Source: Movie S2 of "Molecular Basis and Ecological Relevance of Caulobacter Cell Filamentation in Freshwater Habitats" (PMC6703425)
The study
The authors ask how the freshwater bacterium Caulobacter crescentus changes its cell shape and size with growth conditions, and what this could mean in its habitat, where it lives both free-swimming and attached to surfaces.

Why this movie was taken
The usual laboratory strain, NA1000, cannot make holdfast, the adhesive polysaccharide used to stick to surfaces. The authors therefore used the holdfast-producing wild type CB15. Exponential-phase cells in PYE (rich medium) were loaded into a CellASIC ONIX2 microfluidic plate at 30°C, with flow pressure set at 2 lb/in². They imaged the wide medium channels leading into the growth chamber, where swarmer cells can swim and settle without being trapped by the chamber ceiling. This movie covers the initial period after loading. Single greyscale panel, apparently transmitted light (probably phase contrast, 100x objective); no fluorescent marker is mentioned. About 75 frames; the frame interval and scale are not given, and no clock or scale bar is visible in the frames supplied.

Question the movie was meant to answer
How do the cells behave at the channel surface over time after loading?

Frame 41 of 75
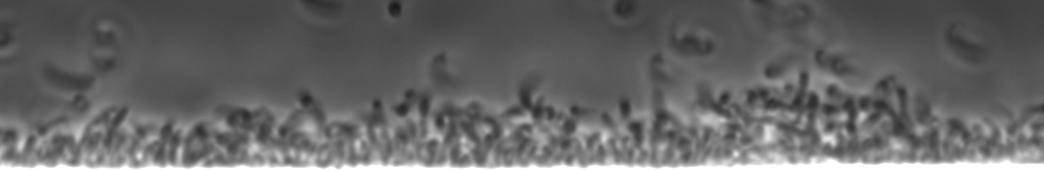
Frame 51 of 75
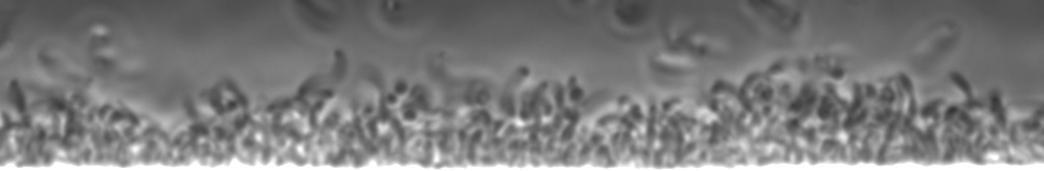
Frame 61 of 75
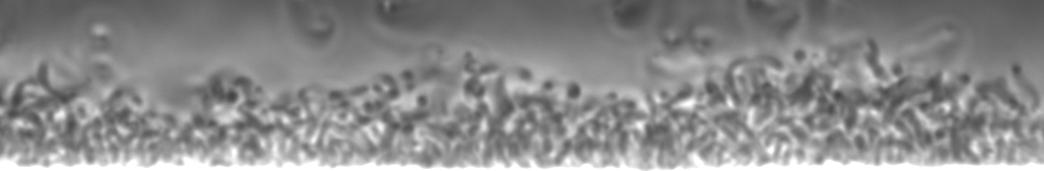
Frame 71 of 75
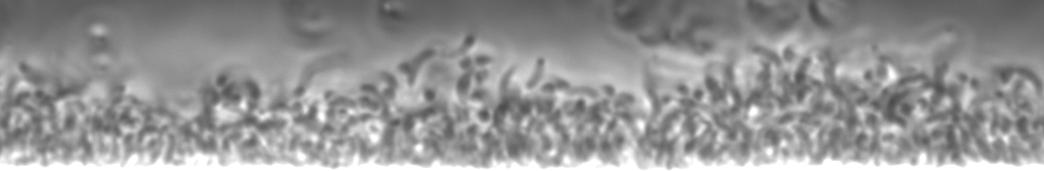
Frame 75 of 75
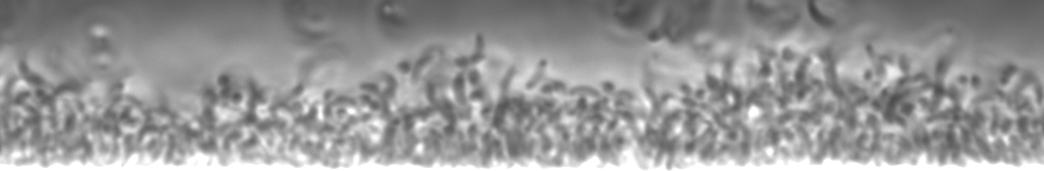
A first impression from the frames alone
Isolated cells exposed to the medium appear to stop growing and dividing as the biofilm quietens. Seen: off-wall cells changed length, divided or gained neighbours over roughly 4-7 frames before about 51. From about 53-55 to 75 the elongated cell beyond the mound and several curved cells keep almost the same place, length and outline, with no clear division. The earlier notes attribute quieting to crowding or oxygen shortage inside the lawn, but these cells are neither crowded nor buried. Inference: a shared cause fits better, such as depleted or interrupted medium, a channel-wide growth arrest, or closer frame spacing. The cells are out of focus, so small length changes could be missed. If the frame interval is constant, this points away from purely local jamming.

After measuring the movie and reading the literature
A young bacterial biofilm slows at every depth
In one movie of one Caulobacter layer, movement fades at all five depths measured, including next to the medium, but only 1 of 8 detached objects shows readable growth followed by a pause, 4 of 8 still change later, and the cause was not tested.

The tests that would settle this claim could not be run. There are no timestamps for frames 62-75, no pump log, no oxygen or nutrient readings, and automated length tracing failed. The claim about isolated cells also ran into contrary counts: 4 of 8 off-wall objects still changed after frame 53.

The clock comes from the paper. The stills in Fig. 6A labelled 0, 3, 6, 9 and 15 h match, by eye, frames 1, 13, 25, 37 and 61. That averages 15 minutes per frame, so closer frame spacing does not explain the slowing before frame 61.

Only 1 of 8 off-wall objects shows readable growth and then a pause. The elongated cell shed a daughter at frames 43-44, lengthened from about 42 to 58 pixels by frames 49-51, and stayed near that length to about frame 63. Its far end met the rising lawn from about frame 56 and was hidden by about 64. Three others look steady but their length cannot be read, and two of these were steady before frame 51. A patch of lumen without obvious cells scores as steady as the elongated cell.

The lawn is the better test, because its surface is in focus and faces the medium. Matching small tiles between neighbouring frames, the share that failed fell at 5 of 5 depths. From frames 36-41 to 71-75 it went from 46% to 0% near the surface and from 59% to 0% 50 pixels down. Surface drift fell from about 1.1 to 0.1 pixels per frame. This is seen, in one field of one movie. It is motion, not growth. Against a full stop, the surface still creeps, a surface cell still extends or uncurls at frames 64-75, and two rough height measures still rise.

A limit shared through the medium, such as falling nutrients or oxygen, is the best account at about 50%. Crowding and cohesion remain close behind at about 30%, helped by deep tiles settling slightly first. The paper does not say whether medium flowed throughout, so no cause can be named.

Fig. 6, which shows this experiment, and the text read do not report a slowdown. The nearest paper opened shows Pseudomonas stopping when flow stops, and Caulobacter arrest in this medium is known in batch culture. What is left as new is small: the near-common timing across depths in one lawn.

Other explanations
1. Crowding or matrix cohesion stills the lawn and the elongated cell that touches it (about 30%). For: contact from about f56 and engulfment by about f64; deep tiles settle slightly first; 4 of 8 off-wall objects keep changing. Against: the surface band facing the medium slows over the same frames; the elongated cell's length stalls at about f50-51, before clear contact.

2. Low contrast and defocus hide growth in off-wall cells (about 12% as the whole account; certainly contributes). For: background without an obvious cell correlates as highly; 3 of 8 objects have no readable length. Against: it does not explain the in-focus lawn surface.

3. Closer frame spacing late (about 5%). Against: 24 frames span 9-15 h, the same average rate as 0-9 h, and most of the slowdown lies within f37-61. Not excluded for f62-75.

4. Drift, repeated or spliced frames (about 3%). Against: late frame shifts are mostly under 0.3 px and no consecutive difference is zero. Frame 66, with a one-frame brightness dip, was left out of the correlation and tile measures.

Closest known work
Nearest opened: PMC13059767 (passages). P. aeruginosa in channels stop elongating about 10-30 min after flow stops in nutrient-limited medium. Same: attached, medium-exposed cells stop growing when supply fails. Differs: species, controlled flow and media, direct growth measurement.

PMC4489657 (opened, passages): Caulobacter in PYE batch culture arrests in G1 on entering stationary phase. Same: species and medium. Differs: bulk culture, no biofilm.

PMC6554397 (opened, passages): Caulobacter colonising channels for 24 h; weak flow nearly saturates the surface. Same: species and setting. Differs: the passages read treat patterns, not a late stop.

PMC9851616 (opened, passages): oxygen limitation, eDNA and dispersal in Caulobacter biofilms. Same: oxygen as a possible limit. Differs: death and dispersal rather than arrest.

PMC11263347 (listing only; not opened): attached E. coli modulate growth in flow.

Left as new: only the depth-by-depth timing of the slowdown in one Caulobacter lawn.

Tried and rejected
Automated length tracing of the elongated cell: unstable, 25-77 px between frames, discarded; the lengths quoted are by eye from a check. Patch correlation as proof of arrest in faint objects: the background control scores as high. Lawn height by texture threshold: two versions disagree and depend on contrast; both still rise late (58.9 px at f61 to 65.0 at f73; a check: 66.3 to 75.9), which, if real, counts against full arrest. Counts of one-frame dark objects as a measure of swimmer supply: peak about f33-37, lower later but never settled at zero and mixed with lawn-edge cells; inconclusive.

